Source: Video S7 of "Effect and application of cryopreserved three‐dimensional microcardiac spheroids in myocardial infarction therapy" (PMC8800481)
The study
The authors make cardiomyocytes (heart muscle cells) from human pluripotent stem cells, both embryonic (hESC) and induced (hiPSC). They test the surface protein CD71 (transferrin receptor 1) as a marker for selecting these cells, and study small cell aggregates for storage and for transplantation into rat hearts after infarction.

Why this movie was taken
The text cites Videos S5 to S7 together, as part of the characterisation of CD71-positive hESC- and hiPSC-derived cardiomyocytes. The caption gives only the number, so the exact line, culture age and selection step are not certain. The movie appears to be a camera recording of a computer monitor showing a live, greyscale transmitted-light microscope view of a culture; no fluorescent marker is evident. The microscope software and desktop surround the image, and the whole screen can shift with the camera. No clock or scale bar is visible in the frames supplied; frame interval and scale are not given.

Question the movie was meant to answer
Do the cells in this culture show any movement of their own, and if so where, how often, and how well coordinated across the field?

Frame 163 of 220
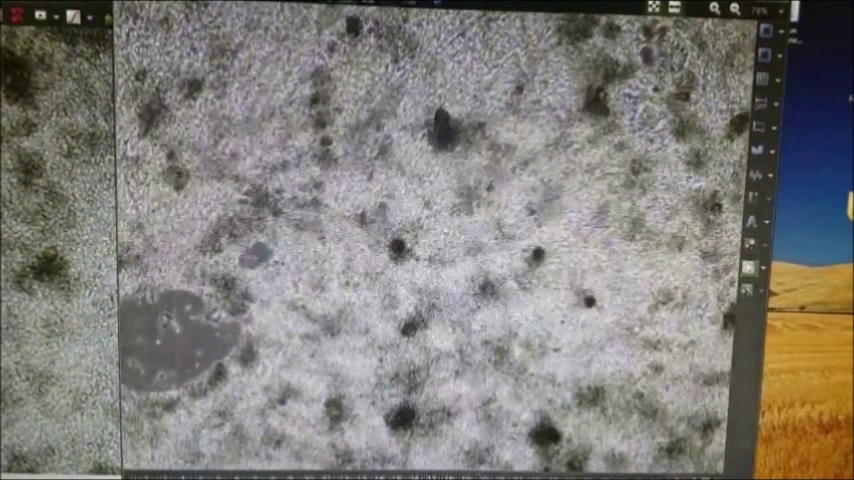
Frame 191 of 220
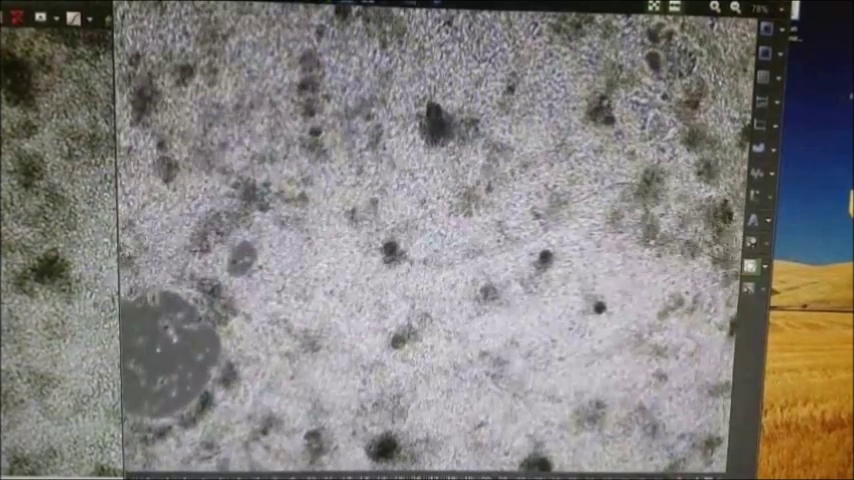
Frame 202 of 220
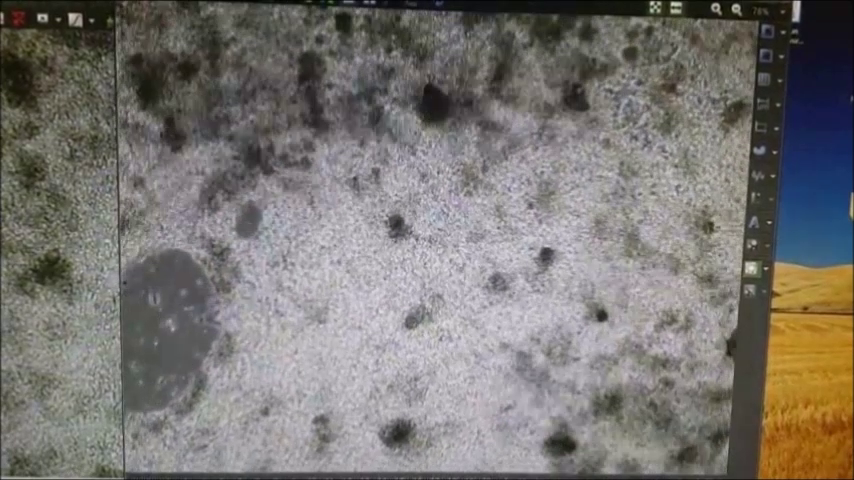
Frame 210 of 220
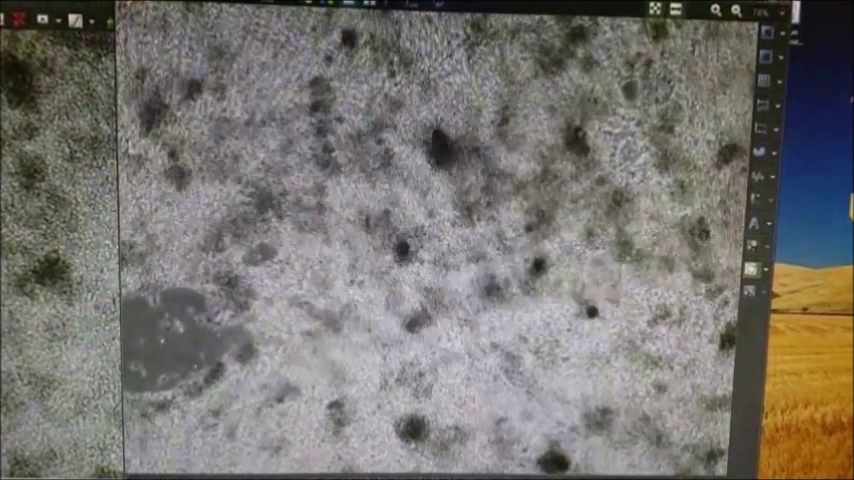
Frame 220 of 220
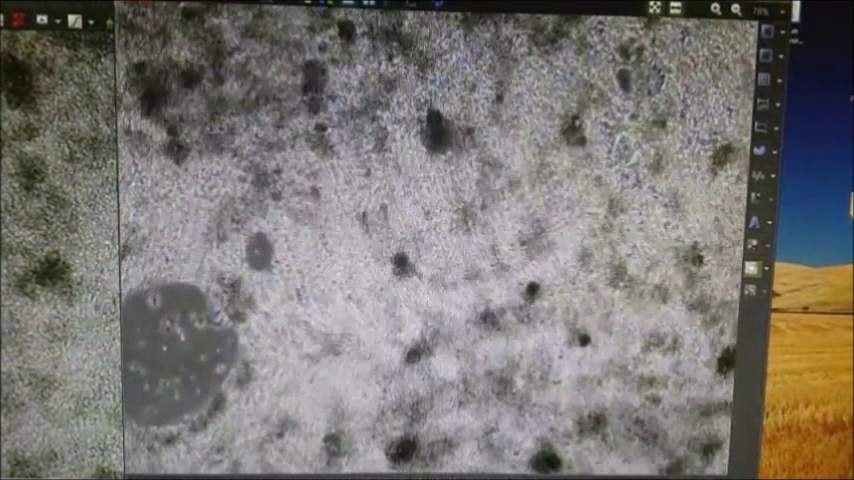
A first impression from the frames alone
A contraction runs down one flank but does not invade the resting centre. Seen: after the central tissue has cleared and lengthened (188-194), dark bunching runs down the far flank to the lower corner by 201-202. The cells around the middle clumps stay bright and, if anything, lengthen. They bunch only later (207-213), when a front reaches them from the upper tissue. In the previous three beats, fronts from this flank did spread inward. Inference: the centre may have been electrically refractory although mechanically relaxed, or coupling from flank to centre may have failed for one beat (functional or one-way block). Alternatively, the strip follows a separate bundle of cells. Established: local block plus delayed entry from another side is one requirement for re-entry. The notes record the quiet centre but do not consider block as the cause.

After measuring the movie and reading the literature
One local heart-cell beat fails to spread inward
In one beating sheet of stem-cell-derived human heart muscle, a patch at the edge of the view once contracted at full strength without its beat spreading into the relaxed centre, which contracted only when a different wave arrived, and the patch then contracted a second time.

What cannot be tested comes first: there is no voltage or calcium signal, no pacing, and the flank lies at the edge of the view. The claim is about one event in one movie, and its cause is inferred.

The culture is a beating sheet of human cardiomyocytes. Fig. 1A of the source paper shows the same field, labelled hiPSC-derived, about day 10. Contraction waves cross it at irregular intervals and from changing directions.

The first reader's event is real. After the sheet relaxes, shortening starts in a small patch at the right edge at frame 195 and runs down that edge to the lower corner by 201-204. Area there falls by 26-33%, as in other beats, while the centre lengthens by about 5%. The flank then largely relaxes. A separate front from the top reaches the centre at about 207 and the flank at 212-215, which contracts again. The flank therefore beats twice while the centre beats once. Over about 140 um shortening drops from .39 to .06; four other waves, of four compared, shortened the same columns by .19-.46. Over the movie, 8 of 9 border events reached .18 or more and this one .07. A static screen area gave near-zero median strain, and an injected 6% central shortening was recovered.

Some measurements blur the picture. The patch edge crept about 80 um inward, one flow method read -.10 at the border, and the centre darkened slightly. The arrest is graded, not a sharp wall.

The cause is less certain. Plain refractoriness fits poorly, since the border was about 28 frames past its last activation and had followed a 16-frame interval earlier. But that earlier beat was weak, and may itself have been partly blocked in the low centre, so refractoriness stays open. Hidden excitation of the centre fits poorly too, as it would have fired again within 6-9 frames at full strength. Source-sink mismatch or weak sideways coupling is the best account, about 50%. A separate bundle or one-way coupling remains possible: inward spread led by this flank alone was never cleanly shown, which corrects the reader's "previous three beats".

Contraction order in such sheets can depart from excitation order (PMC7511828). None of the five other movies opened could test repetition. Re-entry is not shown.

The source passages read use the movie as evidence of contracting cells. Regional and one-way block in human iPSC sheets is already published under fast pacing through a pattern (PMC6610482). What is left as new is one spontaneous instance without pacing or pattern. I score it as a new case of a known kind.

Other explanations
1. Plain refractoriness of centre or border (about 20%). Against: at the failure the border was about 28 frames and the centre about 23-25 past the last activation, yet both shortened after 16 frames (139 to 155), and the centre after 21. For: that 16-frame beat was weak (.17-.18; low centre .14), and in a check it reads 0 in the low centre at x=165-210, so it may have been partly blocked there too.

2. Separate bundle or layer, or fixed one-way or poor coupling from flank to centre (about 18%). For: inward entry led by this flank alone was never clearly seen. Against: waves from above cross the border with continuous fronts.

3. Centre excited with the flank but contracting weakly or held stretched (about 8%). For: small luminance fall in the centre, and shortening under about 3-6% would be missed. Against: no shortening measured; it would have fired again 6-9 frames later at .40, whereas the shortest interval between full events is 16.

4. Display or tracking artefact (about 4%). Against: static tile, duplicate removal, three flow settings, luminance and direct view.

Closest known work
Nearest: PMC6610482 (opened): hiPSC atrial-like sheets, optical mapping; fast pacing through a narrow-to-wide pattern gives regional, unidirectional and 2:1 block, attributed to source-sink mismatch and refractory dispersion. Same: local block in human iPSC cardiomyocytes. Left as new: one spontaneous instance in an unpatterned, unpaced sheet, seen only as contraction.

PMC7511828 (opened): motion vectors plus field potentials in hiPSC-CM sheets; contraction order need not follow excitation order and contraction can start at several sites. Same: contraction waves in sheets. Different: excitation propagated across the sheet; I saw no block in the passages read. The main caution here.

PMC4452796 (opened, a check, keyword passages): re-entry and instability in spontaneous rat monolayers; introduction lists spiral break-up and bursts. Different species; local failure not seen in the passages read.

PMC5874259 (not opened, abstract only): source-sink mismatch and functional block in ventricular tachycardia, review.

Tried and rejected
Tracking all beats against frame 193: too noisy before about frame 120, so earlier timing rests on cumulative frame-to-frame strain. Landmark-triangle measure begun (blobs located) and dropped for dense strain. The duplicate-frame control (192 v 193) is near zero but trivial; the static tile is the better noise estimate. "Previous three beats spread inward from this flank": not supported as written. Speeds and rates not calculated, as the time base is unknown. A complete re-entry loop is not demonstrated.

